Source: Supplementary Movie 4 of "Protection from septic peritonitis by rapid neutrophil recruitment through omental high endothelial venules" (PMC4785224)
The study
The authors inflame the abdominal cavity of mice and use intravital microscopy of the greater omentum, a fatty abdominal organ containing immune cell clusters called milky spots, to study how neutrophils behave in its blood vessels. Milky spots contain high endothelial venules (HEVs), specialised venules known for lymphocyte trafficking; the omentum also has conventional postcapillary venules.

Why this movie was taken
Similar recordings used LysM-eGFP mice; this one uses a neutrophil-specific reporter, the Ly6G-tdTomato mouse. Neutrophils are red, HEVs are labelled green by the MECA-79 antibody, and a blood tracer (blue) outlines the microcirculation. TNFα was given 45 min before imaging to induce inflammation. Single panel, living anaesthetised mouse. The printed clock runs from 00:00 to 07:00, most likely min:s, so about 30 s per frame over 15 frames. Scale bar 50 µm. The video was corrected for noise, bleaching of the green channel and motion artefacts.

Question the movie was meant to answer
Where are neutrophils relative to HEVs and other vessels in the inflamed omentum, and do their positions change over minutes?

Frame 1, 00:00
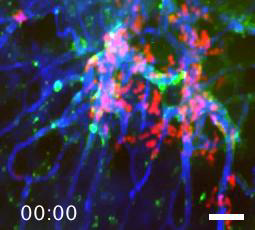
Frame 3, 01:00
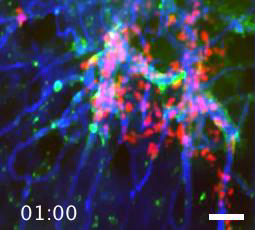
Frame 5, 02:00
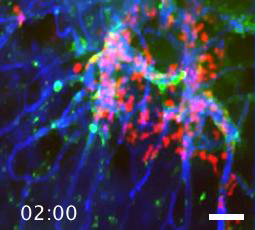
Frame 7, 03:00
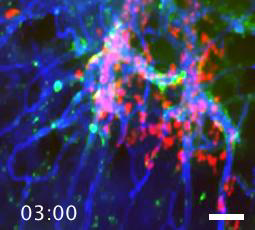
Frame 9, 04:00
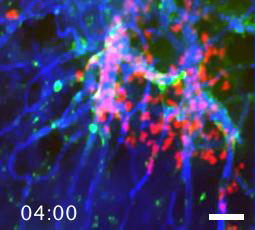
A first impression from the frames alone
A lone neutrophil gives perhaps the clearest exit candidate, away from the HEV-rich trunks, and then stalls. Seen: a solitary neutrophil signal overlaps the blood tracer from 00:00 to 01:30. At 02:00 it looks two-part, with a tracer-overlapping part and a part offset to the upper left with little tracer. From 02:30 the signal lies roughly 10-15 µm from its start, with little tracer overlap, and barely moves until 07:00. My notes missed it. Inference: this could be a cell leaving a vessel with little MECA-79 over about a minute and then pausing. Few neighbours make its identity more secure than that of the candidates near the trunks. Alternatives are a cell crawling off the outside of the vessel, two different cells, or a move to another depth. The long pause also contrasts with the active crawling near the trunks.

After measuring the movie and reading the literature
Lone neutrophil slips off a small omental vessel
In an inflamed mouse omentum, one isolated white blood cell signal (one event in one movie) stretches off a small, weakly HEV-marked vessel and lingers beside it, but the flattened movie cannot show whether it came from inside the vessel or even whether it is one cell.

What decides the question cannot be tested here: no z-stack, no wall label, no faster frames. Tracer dimming, the only substitute, was uninformative. The event is one case in one movie, with no clean repeat in the 5 others opened, none of which is a fair test.

The projected movement is real. In the upper-left corner a Ly6G-tdTomato object sits on a tracer-filled microvessel junction, sends a lobe off it, stretches to about 31 µm with two bridged lobes at 02:00, forms a curved band with its tail still on the vessel at 02:30, and rounds up beside the vessel. Its signal over tracer falls from 0.84 to 0.03 by 03:30. Local drift is at most 0.25 px.

Several measurements cut against a clean exit. Part of the signal is off the tracer in frame 1, and frames 1-2 are near-duplicates. From 04:00 overlap returns to 0.19-0.35. The object is large at 200-278 µm², its red falls about 10-20% after frame 6 while the field's red rises, and the tracker splits it at frames 5-6, leaving room for two cells. In Movie 7 neutrophils clearly in tissue crawl across small vessels and pause. I put vessel exit at about 40%, outside crawling 30%, two cells 25%, artefact 5%.

The pause is fair: net 3.3 µm from 02:30 to 07:00, slow but not unique by net speed. Its cause is untested.

'Little MECA-79' is right in degree: green 63 against about 240 on the HEV bar, strong label 52 µm away, but a streak with about a third of the HEV excess touches the site. The green channel is frozen, as Methods describe, so a MECA-79 time course cannot be made.

The source paper does not discuss this cell. It says PNAd-negative venules mostly hold neutrophils inside at 60 min, which allows exceptions, and Fig. 1f shows tracks branching from such a venule. The nearest opened paper, a 3D omentum study, gives 80% of exit to HEVs and films exits from larger venules. Lingering in the wall is established in cremaster. What remains new is at most one early exit from a smaller vessel, unproven. The original z-stack at 5-10 s with a junction or basement-membrane label, counting exits per vessel length, would settle it.

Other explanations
1. Cell already outside, crawling over or under the vessel (about 30%). For: off-tracer rim at the start, partial return later. In Movie 7, neutrophils visibly in tissue crawl across and beside tracer-filled microvessels, and some barely move. In Movie 2 tracer-leaving and tracer-entering tracks are 4 and 3. Main-movie counts change with tracker settings (1/1, 4/2, 6/0) and that tracker breaks the corner cell, so they decide nothing. Against: stretched, anchored shape is more typical of squeezing out (inference).
2. Two cells, one leaving by blood flow or another route while the other stays (about 25%). For: 30 s interval, large area, two lobes in frames 3 and 5, later fall in red, tracker split. Against: lobes bridged in frames 3, 5 and 6; total red unchanged from frame 5 to 6; area stays large afterwards.
3. Depth or projection change, registration or display artefact (about 5%). Against: drift at most 0.25 px, static neighbours unchanged.
4. The vessel is a weak or patchy HEV: compatible with all of the above and not excluded, since a green streak touches the site.

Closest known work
PMC11196655 (opened, passages), the nearest: 3D intravital omentum with PECAM-1 junction label; 80% of neutrophil extravasation through HEVs, with exits also filmed and counted in 60-85 µm venules, initially fewer than in HEVs. Same: non-HEV exit in omentum. Differs: IL-1β in the described peritonitis and HEV experiments, much larger venules, true 3D. Left as new: only a possible single exit from a roughly 14 µm weakly labelled vessel, early after TNFα.
PMC4785224 (opened, source): HEVs dominate early and PNAd-negative venules follow; same tissue and stimulus, no single-cell early exit of this kind described.
PMC6303217 (opened, passages): cremaster, TNF; endothelial crossing about 6 min, then crawling below the endothelium, with reverse migration in some conditions.
PMC9672103 (opened, passages): cremaster; crawling on pericytes (about 20 min) before leaving the wall. Same: lingering at the wall. Differs: tissue and labels.
PMC6456621 and PMC10431918 (abstracts only): preferred exit sites and tail detachment.

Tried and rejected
Tracer exclusion as an inside/outside test: no signal even in the crowded trunks, so uninformative. MECA-79 over time: impossible, channel frozen. Automatic counting of tracer-leaving against tracer-entering tracks: unstable across settings, and it failed to carry the known corner cell through its 10 µm jump, so its counts carry no weight. Area as proof of one cell: ambiguous, leaning against. Conserved red as proof of one cell: holds only for frames 5-6, then falls. Drift and splice checks: only frames 1-2 near-duplicate.

